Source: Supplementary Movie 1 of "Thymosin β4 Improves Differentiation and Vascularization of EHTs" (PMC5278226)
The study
The authors test what the peptide thymosin β4 (Tβ4) does in mouse induced pluripotent stem cells, in zebrafish vessel development, and in engineered heart tissues (EHTs). EHTs are strips cast from neonatal mouse heart cells in a fibrin/Matrigel gel. Some were treated with Tβ4 (peptide, or an AAV vector with a GFP vector as control) and sutured into dorsal skinfold window chambers on BALB/c nude mice.

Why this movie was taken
It belongs to the graft experiments. It is in vivo fluorescence microscopy of an EHT graft in the skinfold chamber after intravenous injection of FITC-dextran (green), a fluorescent tracer given into the bloodstream. Single panel, 122 frames, 800 by 600 pixels; no clock, scale bar or labels are seen in the first and last frames. Not stated: whether this graft had Tβ4 or control treatment, the day after implantation, the frame interval and the delay after injection.

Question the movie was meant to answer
Where does the injected tracer appear in the implanted graft, and does blood flow through vessels there?

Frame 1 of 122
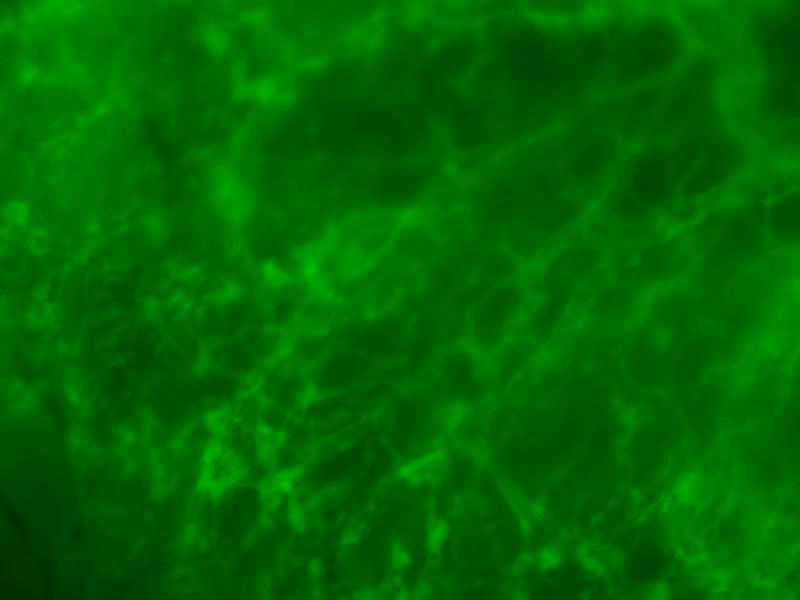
The graft is a strip of neonatal mouse heart cells in fibrin and Matrigel, lying against the vascular bed of the host's skin. Cast tissue starts without a blood supply, so its cardiomyocytes live on diffusion over roughly a hundred micrometres until host vessels grow in, or until endothelial cells carried in with the heart cells form tubes that join the host circulation. FITC-dextran tests that connection: it travels in plasma and stays out of red cells, so perfused vessels should fluoresce, with red cells passing as moving dark gaps. Immature vessels with loose junctions can also leak it into the matrix.

Signal is already widespread in this first frame, so the tracer has probably reached the tissue before filming began. Thin branching strands join into a mesh around darker islands, and a broader band runs along one edge, as expected of capillaries and a larger vessel. Irregular bright patches and a diffuse haze lie between them, which could be leaked dextran, vessels out of focus or autofluorescent matrix; GFP could add to it if this graft received the control vector. Some strands may be matrix fibres rather than vessels. One still frame cannot show flow, nor whether these vessels belong to graft or host.

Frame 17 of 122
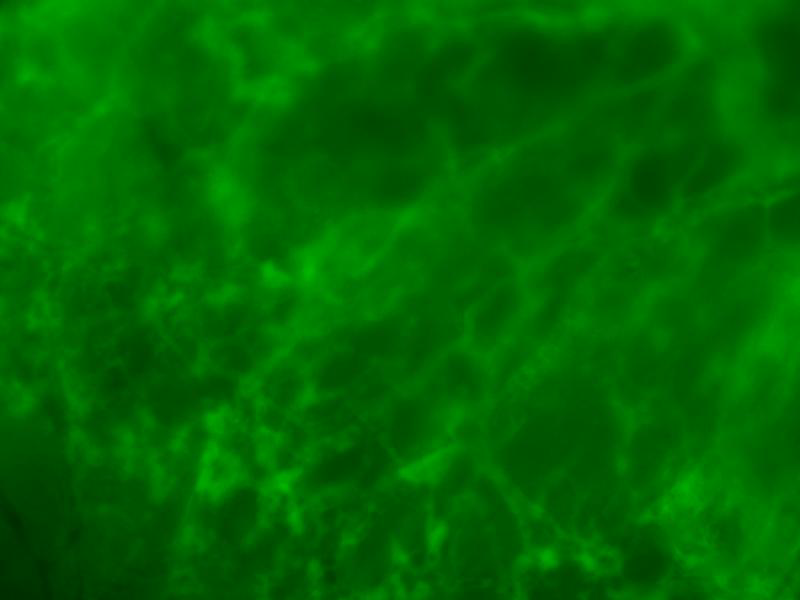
Blood is already flowing through this bed. The grainy diagonal strand beside the large dark island carries beads that advance together toward the field's edge, roughly 0.4% of the field's width per frame, while other beads file down the island's far side and toward the lower-right fork. Tracer-poor gaps between bright stretches are what red cells make as they exclude dextran, since they appear as dark shadows in FITC-labelled plasma (PMC6716780). The bead order persists from frame to frame, so this is transport along a lumen rather than flicker.

The overall distribution holds: no strand fills for the first time and no patch spreads, so the tracer is past its first pass and any leak is too slow to see. The loss of grain by frame 17 comes from defocus, which starts at about frame 16, and not from a change in the blood.

The whole sheet also rocks slightly, about every three frames, probably with breathing, although the unknown frame interval prevents a check against breathing rate.

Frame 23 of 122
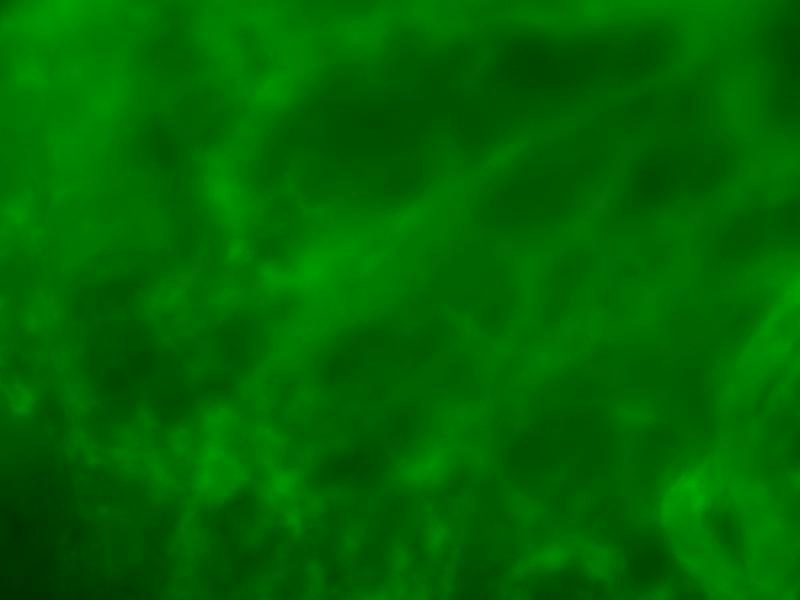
The graft's tracer-bearing structures lie in layers, and the plane of view is now passing from one layer to another. The fine mesh and the small bright patches blur steadily from frame to frame, while at the lower right edge a thick loop emerges around a dark core and the adjoining band resolves into curved parallel streaks. Because the whole mesh blurs together, this is refocusing rather than loss of tracer or capillary closure.

The loop is a perfused vessel. Bright and dark blobs travel from the right-hand edge down into it at about 1.5% of the field's width per frame, several times faster than the beads in the diagonal strand, and keep their spacing as they go. A fold of matrix would not do this. A wider, tortuous vessel bending around a tissue island is common in newly formed or remodelling beds. Some of the haze along that edge was therefore out-of-focus vessel rather than leaked dextran.

Beads in the diagonal strand still advance, faintly, through the blur, so flow in the mesh has not stopped.

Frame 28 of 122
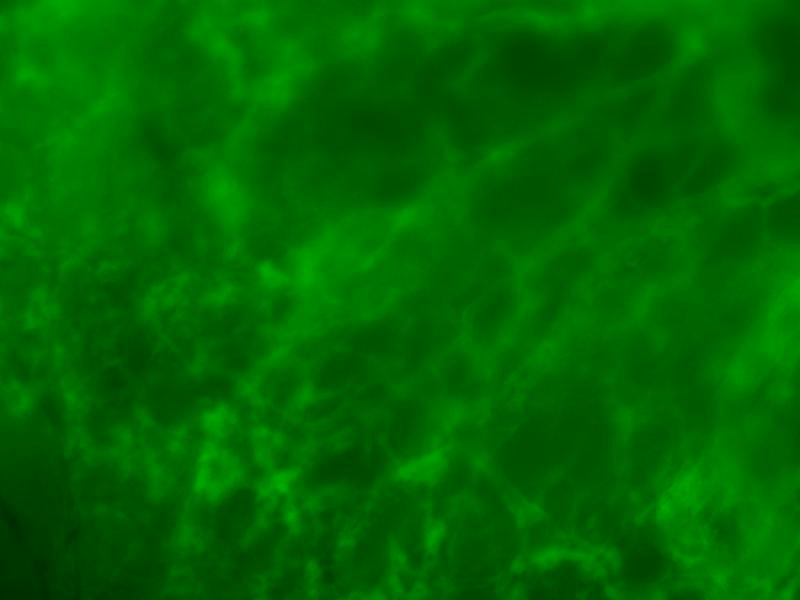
The graft's fine mesh is intact and still perfused: it returns to focus over these five frames as the thick loop at the lower right edge dissolves into haze. This reversal confirms that the earlier fading was a change of focal depth rather than lost perfusion. Refocusing or slow tissue movement could each have done it.

As it sharpens, beads in the grainy diagonal strand keep advancing toward the field's edge, and those in the strand leading to the lower-right fork keep moving toward the fork. The diagonal strands join at nodes around dark islands, and a thin forked branch appears near the right edge, as capillaries would look.

Hair-fine curved lines run between the angular bright patches. They are thin enough to be fibrin or collagen, but along at least one of them the tracer pattern shifts in a consistent direction from frame to frame, which a matrix fibre could not do, so some are probably narrow capillaries. The patches themselves keep their outlines, and could be pooled tracer or cells that have taken it up.

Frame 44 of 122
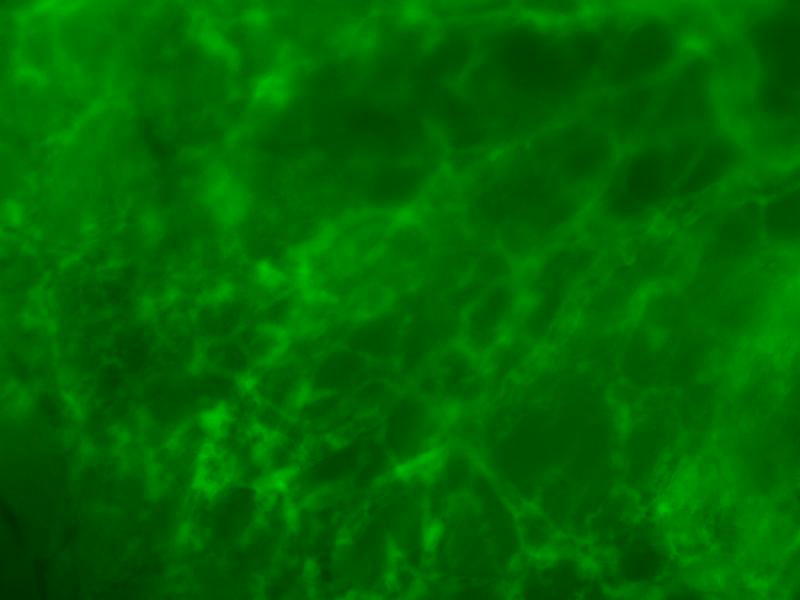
A bright, tracer-rich stretch of plasma travels into the mesh during this interval. It lights the upper end of the smooth diagonal strand beside the broad edge vessel at frame 33, reaches the junction by the dark island at about 36, and by 40 to 42 arrives at the central node, where it divides around the loop. Behind it the strand dims. This is probably a run of plasma with few red cells, and it marks this smooth strand as the route by which blood enters the mesh.

The grainy strand beside it runs the other way: its beads move steadily out toward the field's edge, several times more slowly. Supply and drainage lying side by side in opposite directions fits a capillary bed between a feeding vessel and a draining, venule-like one.

Sharper focus by frames 31 to 33 also shows that the mesh is finer and more connected than the blurred view suggested. Some hair-fine lines carry moving tracer and are capillaries. The angular patches, one of them ringed, keep their shape and place, which fits pooled dextran, tracer-laden macrophages or autofluorescence.

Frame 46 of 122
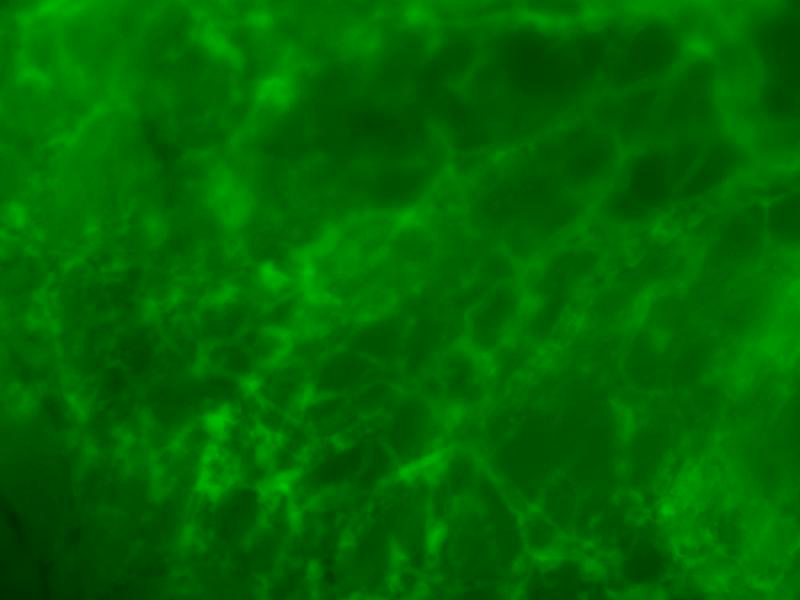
The tracer-rich plasma that entered earlier now gathers at the base of the central loop, where the two arms of the loop rejoin and the signal is strongest by frame 46. The rest of the pattern holds: the mesh, the dark islands and the angular patches, including the ringed one, keep their arrangement, and no leak spreads at this timescale.

Blood continues through the neighbouring strands. Beads in the grainy strand move a little further toward the field's edge, and those in the strand from the elongated patch move toward the lower-right fork. The thin strand meeting that patch is also a capillary, since tracer-rich and tracer-poor stretches run along it toward the patch.

The tissue shifts slightly sideways as one sheet, with patches and strands carried together. Breathing, skin movement or stage drift probably causes this. Graft contraction is less likely, because beating muscle should distort the mesh locally rather than carry it along intact.

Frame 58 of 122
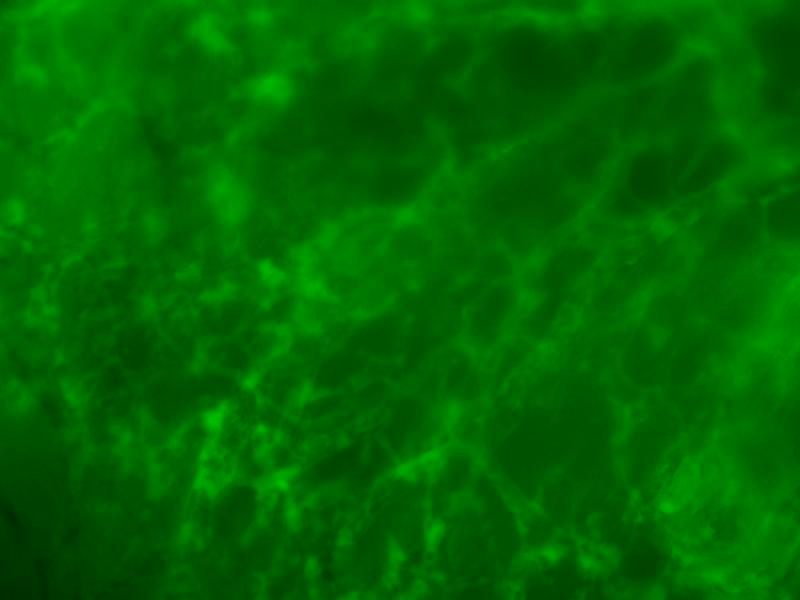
The tracer-rich plasma leaves the loop's base, passes around the next dark island and reaches the junction above the elongated patch by about frame 52, so blood is crossing the mesh from the edge vessel toward its centre. Beyond that point it is too faint to separate from the cells around it.

The thin strand joining the elongated patch fades and returns over these frames. Bright and dark stretches run along it toward the patch, so much of this flicker is plasma alternating with red cells rather than a fixed fibre passing through focus, although focus also varies slightly. One especially bright bead in the grainy strand, from frame 54 on, creeps toward the field's edge with the red-cell gaps around it. It could be a gap rich in plasma or a labelled white cell.

The angular patches keep their outlines, so most are not plasma moving through open lumens; pooled dextran, tracer-laden cells and autofluorescence all remain possible. Neither the islands nor the matrix brightens, so leakage is not visibly progressing.

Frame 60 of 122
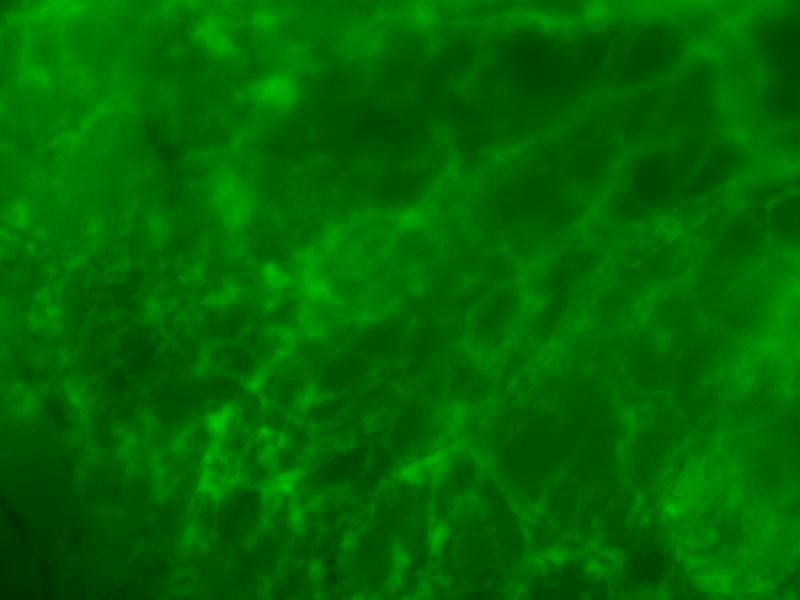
Flow continues along the same routes over these two frames: beads in the grainy strand move out toward the field's edge, and others advance along the far side of the large dark island and toward the lower-right fork. At frames 59 and 60 a new tracer-rich stretch appears at the upper end of the smooth diagonal strand, beside the broad edge vessel, where blood enters the mesh. No patch spreads into the matrix.

The tissue again slides slightly as one sheet, with the angular patches, mesh and edge structures displaced together, so breathing, skin movement or stage drift remains more likely than local contraction of the cardiomyocytes.

The hair-fine lines between the patches soften while the loops around the dark islands near the centre become a little clearer, which suggests that they lie at different depths or that the sheet tilts as it moves.

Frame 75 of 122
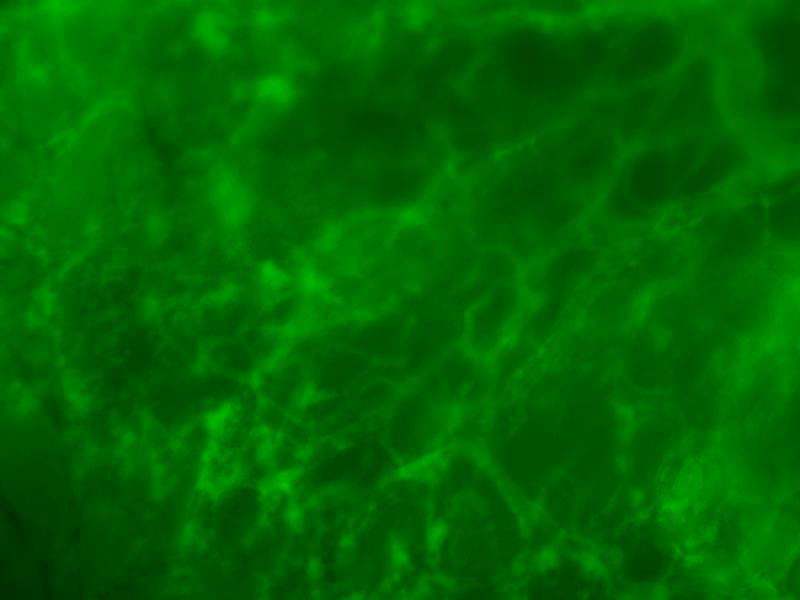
A large plug of tracer-rich plasma sweeps down the smooth diagonal strand, the clearest sign yet that blood enters the mesh here. It lights the upper strand at frames 61 to 63, lies beside the dark island at 65, and divides at the junction by 67: the main part continues down the strand while a smaller part takes a side arm that passes over or under the grainy strand. The main part reaches the central node at about 72 and by 75 splits again to run down both arms of the loop. The strand dims behind it.

Dividing at two branch points shows that this is fluid rather than a cell or clump. It is probably plasma with few red cells, which other work explains by uneven sharing of red cells where vessels branch (PMC4552763). Focus cannot mimic it, because the bright stretch advances at every frame while its neighbours hold steady.

The plug covers about 5% of the field's width per frame at first and about half that beyond the junction, as expected when flow divides. The beads in the grainy strand, which move out toward the field's edge, are about ten times slower, as in a wider collecting vessel. Whether these vessels belong to graft or host remains unknown.

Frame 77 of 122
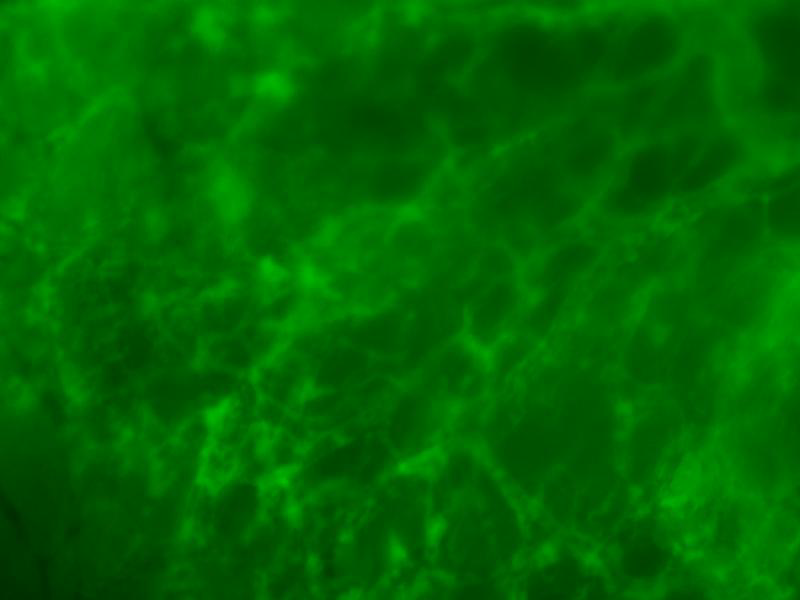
Plasma keeps moving through the central loop. At frame 75 the plug outlines both arms, the strand along the loop's right side and the thin branch on its left. At 76 the two streams meet in the curve at the loop's base, and by 77 that fork is the brightest part while the right-hand strand and upper loop have dimmed. A vessel that divides around an island and rejoins gives the tissue inside it supply on both sides, and the order of brightening continues the path from the edge vessel.

The tissue begins to shift at frame 77, but the sequence was under way before that and survives when the shift is allowed for, so it is flow rather than a change of depth. Tracer-poor blood, probably richer in red cells, follows in the arms. The grainy strand's beads still move the other way, toward the field's edge. The angular patches stay fixed, as expected of material outside the moving blood.

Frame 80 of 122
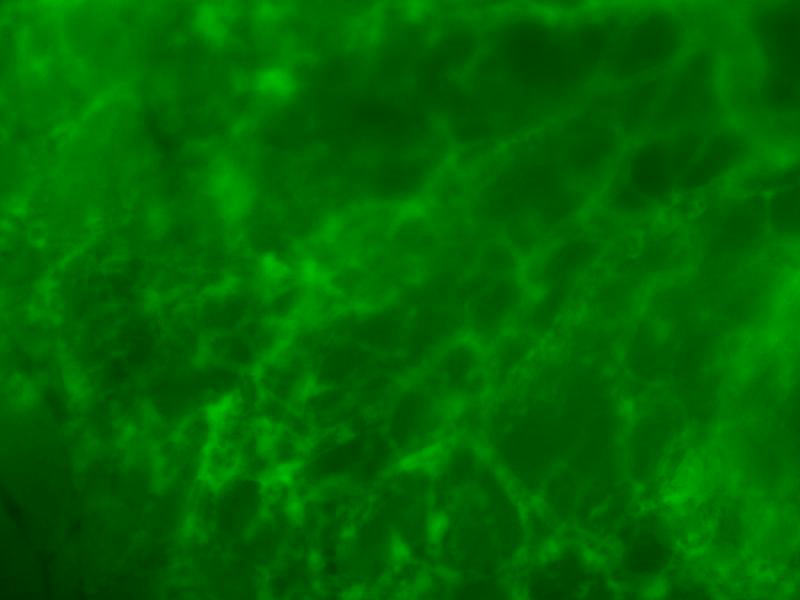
Plasma carries the tracer out of the fork at the base of the central loop and around the next dark island. At frame 77 both the fork and the short upright branch are bright. By 78 the signal has moved to the fork's left shoulder while the upright branch fades; at 79 it forms an arch over the island, and by 80 most of it has moved along the arch's left side, with a fainter part down the right. The upright branch is the loop's left arm, through which plasma had arrived, so its fading is the tail of the plug leaving rather than a branch refused.

The whole tissue slides toward the top of the field during these frames, but the bright stretch moves relative to the mesh around it, so a change of depth does not account for the handover. The grainy strand stays beaded, with red cells and plasma moving out toward the field's edge. The angular patches stay fixed, with no spread of tracer into the matrix.

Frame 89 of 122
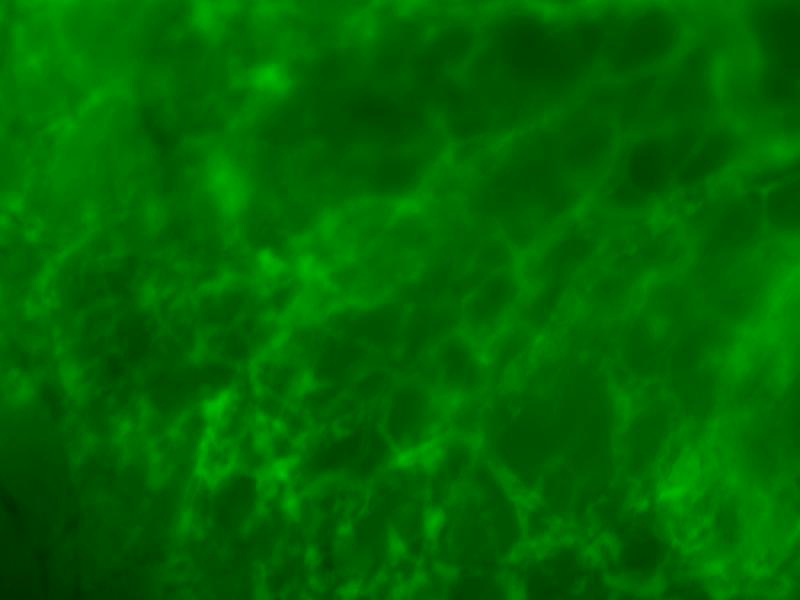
The plasma plug crosses the arch and enters the capillaries beyond. It moves on to the next junction at frames 81 to 83 and divides there at 84: a weaker part goes left toward the hair-fine lines, and the rest turns down beside the dark island, reaching the elongated patch at about 88 to 89. It now moves at only about a quarter of its early speed, as blood does when it spreads over more channels. The arch dims because the plug has left it.

A second plug enters meanwhile. It is in the upper diagonal strand at 84, divides at the same junction at 86, sending part into the side arm, and is well down the strand by 89. Tracer-rich plasma therefore arrives in pulses.

The thin strand meeting the elongated patch becomes clearer as tracer runs along it toward the patch, which makes it a capillary rather than a matrix fibre. The beads in the grainy strand lose contrast by 89 as focus slips, although they still move. The angular patches stay fixed, so leakage still shows no visible progress.

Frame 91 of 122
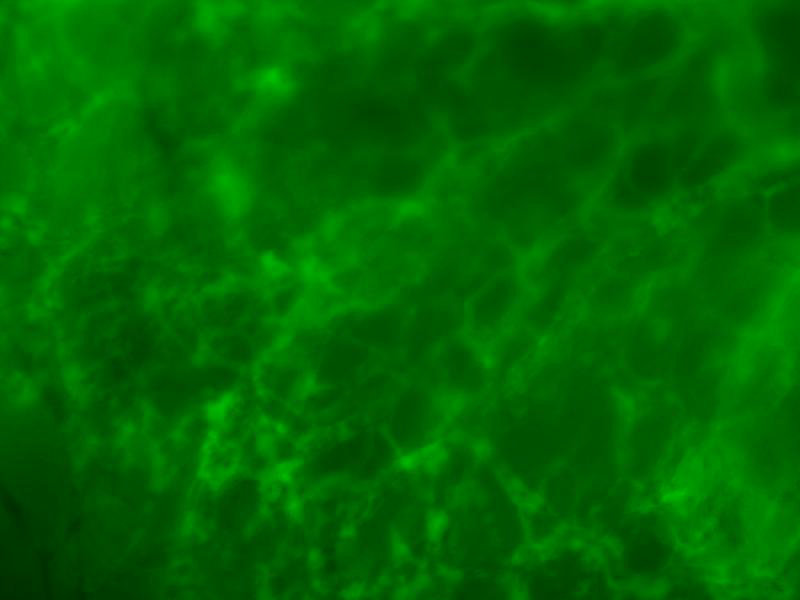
Two plasma-rich segments are moving through the bed at once. The earlier one slips past the elongated patch toward the vessel below it, while the newer one advances down the diagonal strand from above the central node, with dimmer blood behind it. Because the same path lights up again in the same order, this strand is a lasting supply route rather than a chance brightening.

The left branch of the central loop also becomes more distinct by frame 91, before the new segment has arrived. That clearing happens along its whole length, so a change in depth is likely there.

The tissue again slides slightly as one sheet, carrying mesh and angular patches together. Breathing, skin movement or stage drift explains this better than beating cardiomyocytes, since the mesh is not locally distorted. Beads in the strand toward the lower-right fork stand out strongly and keep moving toward the fork.

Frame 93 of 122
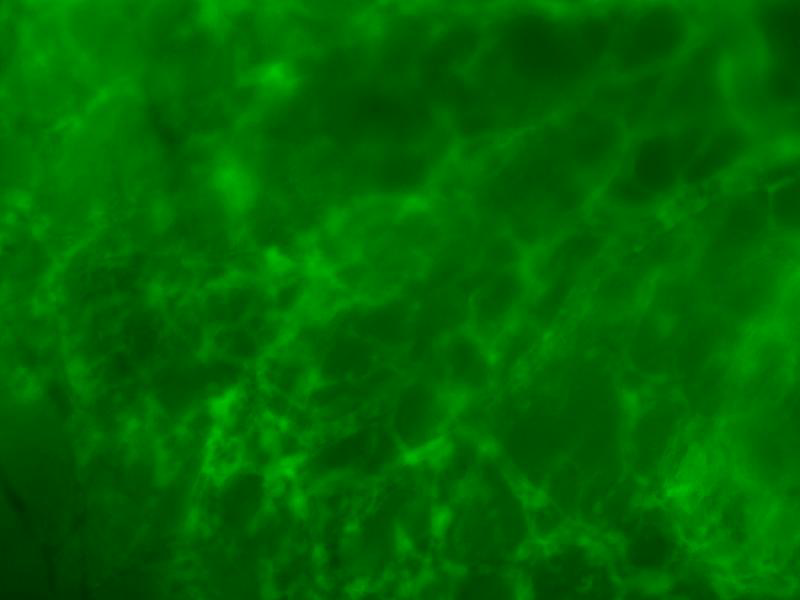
The newer plasma segment reaches the central node by frame 93, while the remnant of the earlier one creeps down the vessel below the elongated patch. The segment is smaller and dimmer than the first, so it changes the strand's brightness without standing out by eye, but it has moved at every frame along the same path.

The whole sheet slides a little further, carrying mesh, patches and the fine branch near the edge together, as breathing, skin movement or stage drift would do. During this slide the left branch and base of the central loop soften while the next dark island regains a faint arch. No segment passes from loop to arch here, so this change is probably one of depth, unlike the stepwise handover at frames 77 to 80.

The strand near the edge vessel looks beaded, with red cells and plasma moving outward more slowly in these frames. Beads toward the lower-right fork keep their pace. The angular patches, including the ringed one, neither spread nor lose their outlines.

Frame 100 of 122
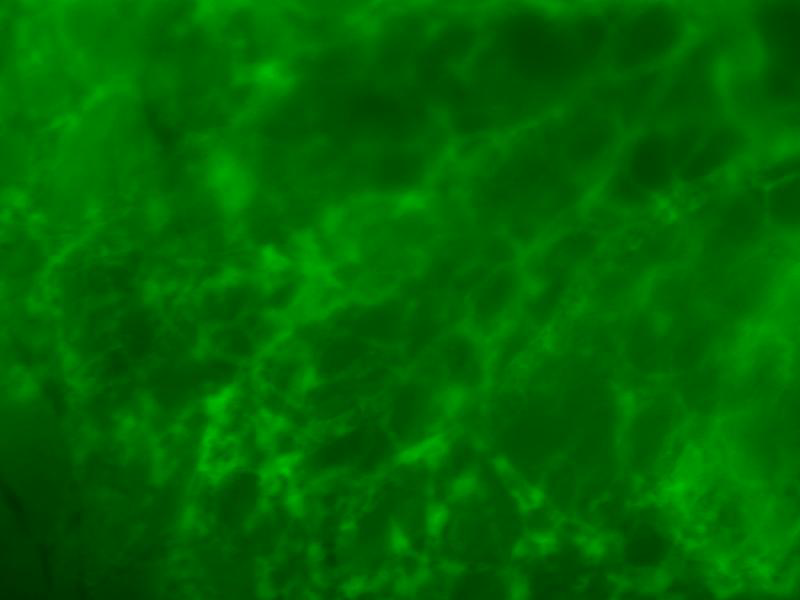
Blood in the link between the elongated patch and the lower-right fork has separated into lengths. By frames 98 to 100 a tracer-rich plug with a sharp upstream end lies in the link and creeps toward the fork, and the dim stretch behind it, probably packed with red cells, leaves the gap that makes the fork look detached. The vessel is not closed, because beads move along it throughout.

The remnant of the large plasma plug leaves down the vessel below the elongated patch between about 93 and 97, roughly 35 frames after it entered beside the edge vessel. The second plug passes the loop faintly, and another tracer-rich stretch is entering the upper diagonal strand by 99.

Long strands running toward the edge vessel become more continuous as the sheet reaches its greatest displacement, about 2% of the field's width, and focus shifts slightly with it. The beaded strand near the edge keeps draining outward. The angular patches keep their arrangement, with no sign of spreading leakage.

